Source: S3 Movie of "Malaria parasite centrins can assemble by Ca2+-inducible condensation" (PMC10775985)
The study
The authors ask how centrins, small calcium-binding proteins found at centrosomes, assemble. They work with centrins of the malaria parasite Plasmodium falciparum and of other species, using purified proteins in solution and living parasites.

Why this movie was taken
It is part of the test-tube work; there are no cells in it. It films a solution of P. falciparum centrin 1 (PfCen1) with a 6His tag, made in E. coli and purified, at 200 µM in 50 mM BisTris, pH 7.1, at 37°C, in a well of a non-binding plate. Calcium chloride was added to 2 mM; the plate was briefly taken off the microscope for this. The caption also mentions EDTA (a calcium chelator, 10 mM), but the printed labels on the first and last frames mention only calcium. Single panel, greyscale transmitted light (the methods say DIC), no fluorescent marker. One frame per second; the printed clock gives approximate time after calcium, from 30 to 216 s. The field is 50 x 50 µm; no scale bar.

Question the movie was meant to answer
What, if anything, happens to the appearance of the PfCen1 solution over the minutes after calcium is added?

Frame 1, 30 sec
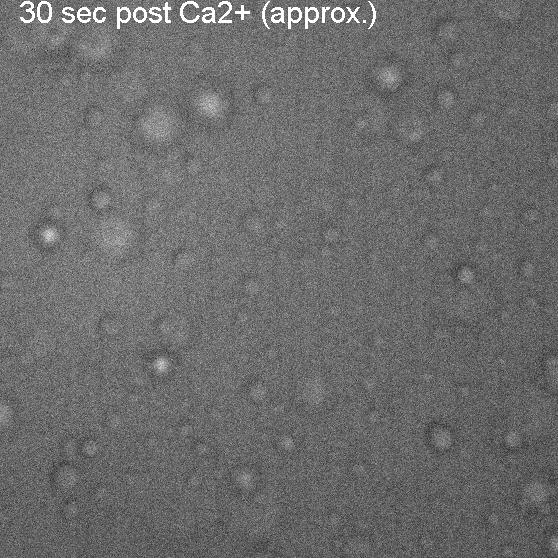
The only macromolecule here is PfCen1, a small centrin built, like calmodulin, from two lobes carrying EF-hands, loops that can grip calcium. In other centrins, calcium binding opens a lobe and exposes hydrophobic surface that can hold partner proteins, and the flexible N-terminal tail is needed for calcium-induced self-assembly (PMC8622359). In the parasite, centrins sit at the centrosome-like organiser of nuclear division. This experiment removes every partner and asks whether calcium alone makes the protein assemble. At 2 mM, calcium is tenfold over protein, more than four ions per molecule, although the weakest sites of some centrins have millimolar affinity (PMC8622359) and such sites could stay partly empty. Binding itself should finish far faster than the first 30 s, so any slower change would reflect molecules gathering.

By 30 s the solution is already not uniform: scattered rounded bodies, most with a core about 0.5–1.5 µm across and a few blurred ones nearer 2.5 µm, differ from the surrounding fluid in refractive index. Some are compact and sharp, others broad and faint, probably because they float at different depths, so apparent size is only a rough guide. Roundness suggests protein-rich liquid droplets, but one still frame cannot exclude compact aggregates or bubbles; fusion and relaxation to a sphere would favour liquid. Without a frame from before calcium, the movie also cannot show that calcium produced them. Much of the central region still holds only faint bodies.

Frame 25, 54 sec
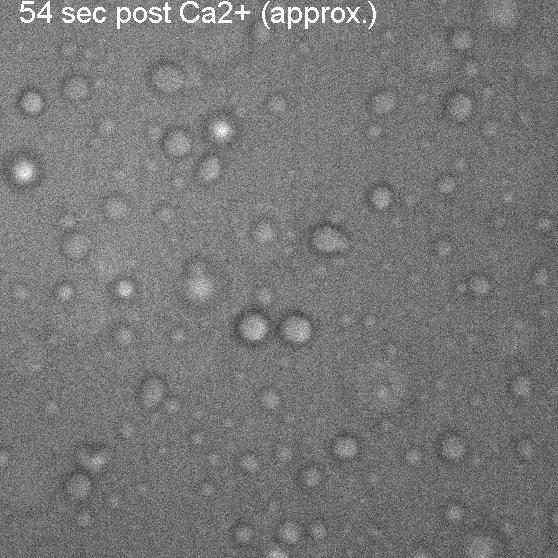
PfCen1's bodies are now gathering in the imaged layer, probably by sinking onto the well floor, rather than visibly growing one by one. Several arrive as broad, faint discs, sharpen to bright points, then become crisp, dark-rimmed discs that nearly stop; two now lie side by side in the formerly sparse centre. Bodies low in the field that were already sharp keep roughly their size and shift only together, as stage drift would move them, while others wander independently. Sinking would mean they are denser than buffer, as expected of concentrated protein and unlike rising bubbles, although the movie does not show which way is up. More bodies here therefore need not mean more protein has condensed.

A few are no longer round: a central body is egg-shaped, probably one newly arrived body joining a small neighbour, and some others are oval. That could be liquid coalescence caught midway or merely sticking; rounding up would favour liquid.

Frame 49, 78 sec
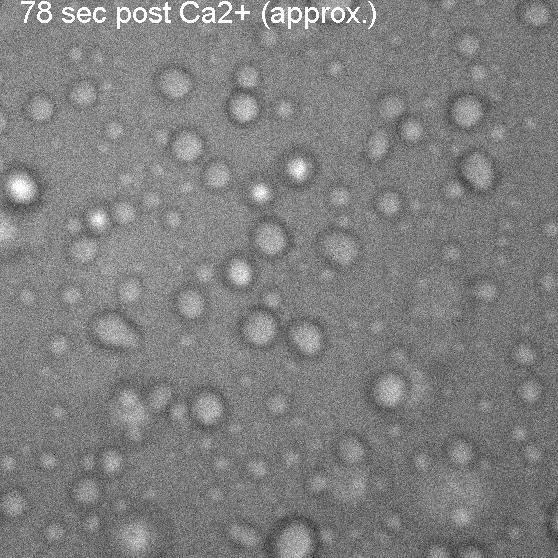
PfCen1's bodies are now behaving like a liquid: they merge on contact, and merged shapes relax within seconds. On the left, a newly settled body lies against a small neighbour at 74 s, and by 78 s the two share one pear-shaped outline. A small oval body above and to the left of the central egg goes from nearly twice as long as wide at 54 s to almost round by 57–60 s, with little change in area. Surface tension would do this when molecules inside can rearrange, whereas rigid aggregates should keep their shape. Rounding about 2 µm of material in a few seconds means the interior flows readily.

The egg itself loses its protrusion by about 60 s, after growing a little, probably by taking in a second small neighbour at 57 s. It then stops short of round and stays about 1.3 times longer than wide through 78 s. Flow that is fast and then halts suggests something holds the outline, perhaps contact with the well floor.

The central pair stays separate, so proximity alone is not enough. Its right-hand member becomes teardrop-shaped by 62 s and is still oval, probably after absorbing a smaller droplet.

Droplets keep arriving through the same blur-to-point-to-disc sequence, some larger than before, so settling still supplies most of the increase. Larger droplets sink faster, and merging in the fluid above could enlarge them, although that is not seen here.

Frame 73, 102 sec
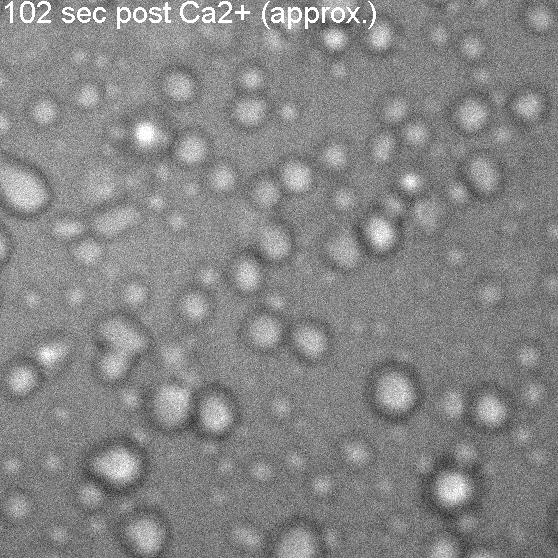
PfCen1's droplets keep fusing, but newly landed and already settled material relax at very different rates. At lower left, a droplet comes down among small neighbours; at 82 s it has a pointed protrusion toward them, and by 86 s it is one round, larger disc. The pear-shaped droplet above it barely rounds between 78 and 98 s, and two small droplets that join at 86 s remain a rod at 102 s. A viscous interior alone would not explain this gap. Probably the settled droplets adhere to the well floor, which pins their edges, although they could also be stiffening with age. A small droplet hidden beneath the larger one could make its rounding look faster than it was.

By 102 s another arrival has joined the pear into a bent, multilobed body, while the large droplet at the left edge has become elongated. The central pair still touches without merging. Larger droplets, some 3–4 µm across, keep settling, so coverage rises through delivery and fusion; further condensation remains unproven.

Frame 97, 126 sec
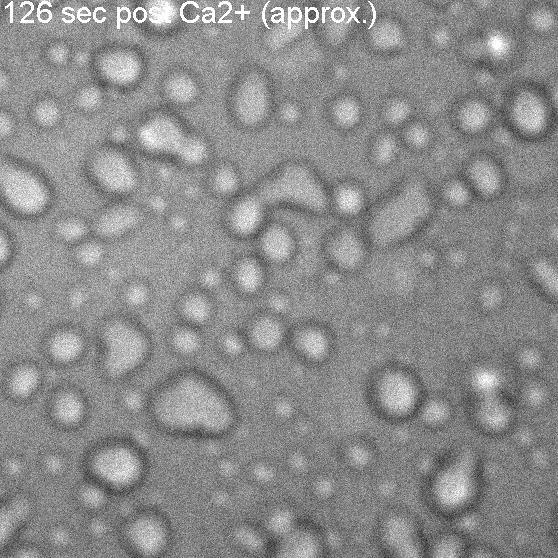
PfCen1's settled droplets now fuse in groups, often when a new arrival bridges or enlarges them. Two large neighbours at lower left stay separate until a droplet lands in the gap between them; by 114 s all three share one lobed outline, and by 118 s it has smoothed into a bean about 7 µm long. Near the centre, two droplets and an arrival similarly become an arch. An upper pair that had sat side by side since 78 s necks at 114 s, just after an arrival lands on its upper member at about 112 s, so added liquid probably pushed that droplet's edge across the gap.

Necks fill within about 4 s, even between droplets that had already settled, so the interior still flows and stiffening with age becomes a weaker explanation for the earlier slow shapes. Full rounding is another matter. At nearly constant area, the upper pair shortens quickly, pauses at about twice as long as wide from 120 to 123 s, then shortens again to about 1.5 by 126 s, as if its edge stuck and slipped. The bean keeps its flat underside and the arch its hollow through 126 s, roughly tracing the droplets that made them. That favours outlines pinned by adhesion to the well floor, where the droplets have probably spread. The central pair still has not merged, perhaps because pinned edges keep a thin gap open.

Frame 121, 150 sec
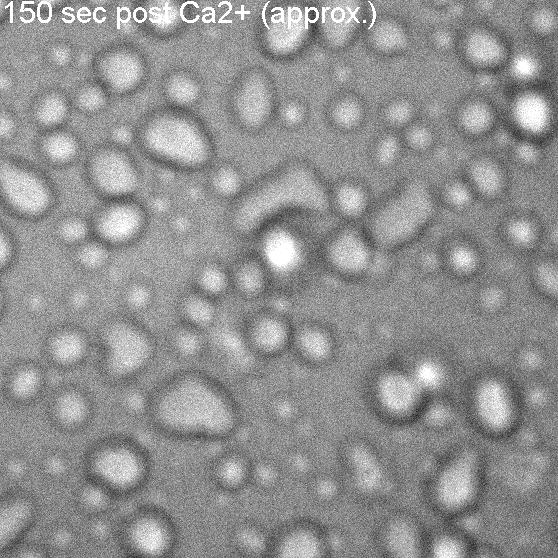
PfCen1's droplets now show that touching and merging are separate steps: a newcomer may wait beside a settled droplet for seconds, then join it quickly. On the right, one site takes in two arrivals in turn. The second is a bright point from about 136 s and part of one smooth oval by 146 s. The large droplet to its left absorbs one arrival within a few seconds at about 133 s, yet another has stayed distinct beside it since 142 s. The wait probably reflects drainage of the last thin film of buffer, or an arrival still slightly above its neighbour.

The two-lobed upper-left droplet, whose right-hand lobe turns bright at about 131 s, probably from another arrival, smooths into an oval by about 138 s, so the interior still flows at this age. The arch absorbs its left-hand lobe by about 130 s yet keeps its hollow, and the bean keeps its flat side, which again favours pinned edges. These large bodies look pale, as flattened, weakly focusing droplets would. The body beneath the arch turns intensely bright after an arrival appears beside it at about 132 s and joins it at 133 s; it is probably a taller lens that has not spread.

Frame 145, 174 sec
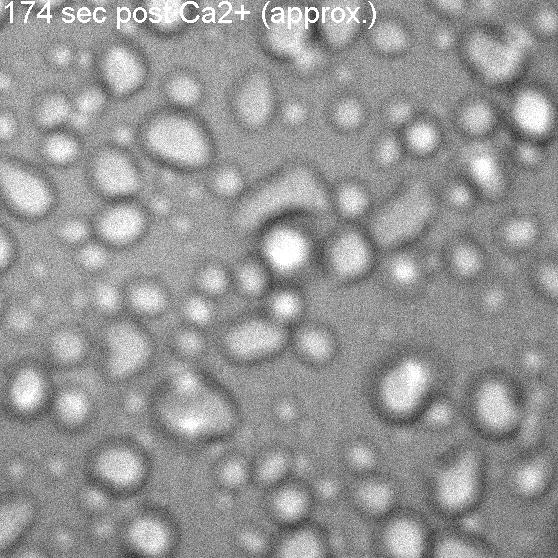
PfCen1's droplets now grow mainly by taking in arrivals. Those left alone, including the arch and several large ovals, keep their outlines, and small droplets beside large ones do not visibly shrink. Transfer of protein between droplets through the buffer is therefore too slow to detect here, and the protein-rich phase may be close to balance with the solution around it.

The central pair shows this clearly. A droplet settles beside its left-hand member by 154 s, necks with it at 162 s and forms one oblong by 166 s, while the right-hand member still stays separate. The arrival waiting beside the large droplet on the right since 142 s joins at about 158 s, so contact outlasted the merger itself severalfold.

The bean's flat underside bulges after an arrival from below at 162 s, so adhesion probably pins edges only until added liquid pushes them outward. Bright patches within it may be arrivals resting on top or still merging. At upper right, two successive mergers leave a heart-shaped body.

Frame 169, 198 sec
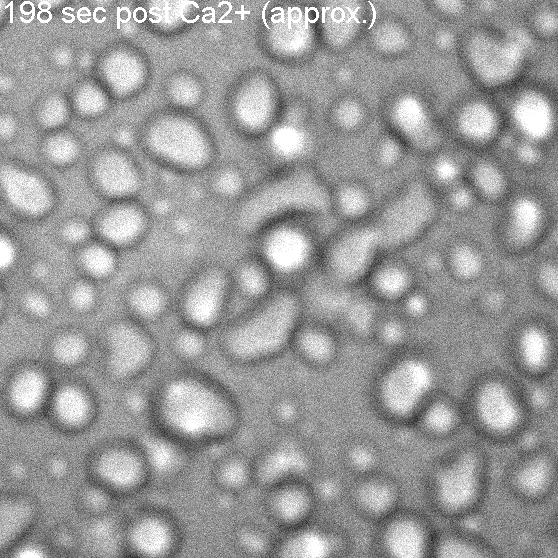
PfCen1's droplets remain liquid and keep coarsening, more than three minutes after calcium, but fusion no longer guarantees rounding. The large oblong right of the arch and its lower-left neighbour lie close without joining until an arrival reaches the gap at about 190 s. By 194 s they are bridged, and at 198 s they form a dumbbell with its waist still open. The left-hand member of the central pair absorbs its upper-right neighbour by 178 s, yet its bent shape lasts through 198 s.

The upper-central oval shows how pinning can yield. It takes in an arrival at about 186 s, and by 189 s it is nearly twice as bright and somewhat rounder over about the same area, so the added protein-rich liquid probably thickened the droplet first. By 198 s it has dimmed slightly and covers roughly 10–20% more area, as if its base then crept outward. In the lower-left bean, the upper bright patch fades and the lower one softens but persists, consistent with arrivals slowly merging into it.

A bright droplet lands between this oval and the arch at about 197 s and joins neither. Blurred bodies still appear above the settled layer, so delivery continues; these frames cannot separate it from further condensation.

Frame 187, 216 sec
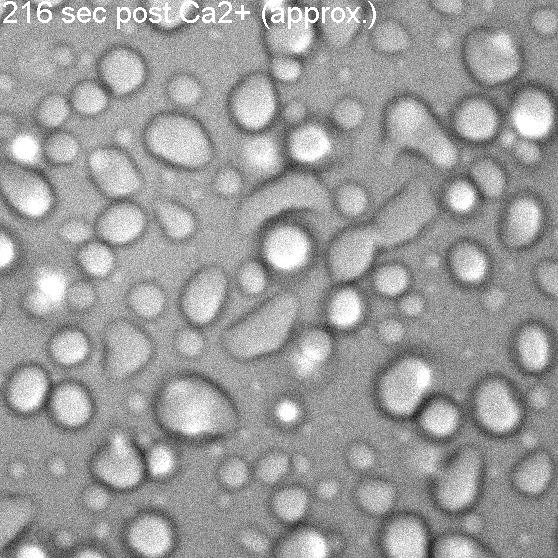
PfCen1's droplets are still fluid at the end, but how fully they relax depends on where liquid is added. The dumbbell right of the arch keeps its open waist for about 20 s, although necks elsewhere filled in about 4 s; its pale, probably flattened lobes fit pinned edges better than a stiff interior. The crisper rims from 201 s are a focus step, not a change in the droplets. Added liquid can undo a pinned shape: an arrival lands at the notch of the upper-right heart, and the body ends nearly round by 214 s. On the right, an arrival beside a settled droplet at 207 s is part of one oval by 210 s.

Below the heart, another joins an elongated droplet by about 208 s, making a club. From 212 s the club also fuses with a small neighbour on its other side, which dims as the outlines become one, leaving a second arched body; the small droplet has probably flattened or drained into the larger one. The right-hand member of the central pair brightens as blurred bodies reach it, yet the pair stays separate. At lower left, a pointed cap is probably fusion caught midway.

Blurred bodies still arrive, and no general dissolution appears. The movie supports liquid-like PfCen1 condensates in calcium; without before-calcium or EDTA frames, it cannot by itself show calcium dependence or reversibility.

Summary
PfCen1 is a small EF-hand protein. Calcium probably opens hydrophobic surfaces through which its molecules associate, with help from the flexible N-terminal tail that other centrins need for self-assembly (PMC8622359); the movie cannot show that step. By 30 s the solution already held scattered rounded bodies, most with cores of about 0.5–1.5 µm. From 30 to 54 s and onward, more came into focus and nearly stopped, as dense droplets sinking onto the well floor would. Between 54 and 60 s a merged body rounded up within a few seconds, which marks the material as a readily flowing liquid rather than rigid aggregates. From about 102 to 126 s, settled droplets fused in groups, often when an arrival bridged or enlarged them, with necks filling in about 4 s. Some products, such as the arch and the bean, kept irregular outlines, probably because their edges adhered to the floor. From 150 to 216 s, droplets grew mainly by absorbing arrivals, and fusion was still under way at the end. The surface layer thus became fuller and coarser through settling and coalescence, with any continuing condensation unresolved.

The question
After calcium, the PfCen1 solution contains micrometre-sized, protein-rich droplets that settle, fuse and coarsen over about three minutes. The movie answers this clearly for appearance: bodies covering about 3% of the imaged layer are present at 30 s, merged shapes round within seconds by 60 s, grouped fusion products stand at 126 s, when coverage is near 20%, and large, still-fusing droplets cover roughly a quarter of the field by 186 s. The companion movies of PfCen3 and human centrin 2 also show droplets collecting and fusing after calcium, so the behaviour is not peculiar to this protein. The movie answers only partly whether calcium causes it. No frame precedes calcium, none shows EDTA, and the first 30 s are missing, so onset, calcium dependence and reversibility are not shown. A companion PfCen3 movie after EDTA still holds many clustered spheres, so reversibility cannot be assumed for every centrin. Nor can rising coverage measure condensation, because settling brings droplets into the imaged layer.

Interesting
First, the arch keeps its hollow from 126 to 216 s while necks elsewhere fill within seconds. Condensate probably wets and pins to the well floor, and the pinning can yield: the upper pair relaxes in steps, and the upper-central oval first thickens and then widens after an arrival. Settled human centrin 2 droplets in the companion movie also have irregular outlines. Wetting could bear on how centrin spreads over cellular surfaces. I am fairly confident of the persistence, less of the cause. Side-view confocal imaging of labelled PfCen1 on differently coated wells would test it.

Second, the central pair stays unmerged from 54 s to the end, although the left-hand member takes in arrivals at about 162 and 176 s and the right-hand one probably does near the end. A thin buffer film, charge repulsion or pinned edges could separate them; the cause is uncertain. Pushing droplets together with optical tweezers would discriminate. Varying salt would be harder to read, because high ionic strength suppressed calcium-induced self-assembly of a related Toxoplasma centrin (PMC7465447).

Third, small droplets beside large ones show no general shrinkage: their typical contrast stays within about 20% of its starting value from 125 to 196 s, although small focus changes limit this test. Protein transfer through buffer may be slow, as a low dissolved concentration would predict; confidence is modest over so short a time. Longer imaging, FRAP and measuring the dilute phase after centrifugation would test this.

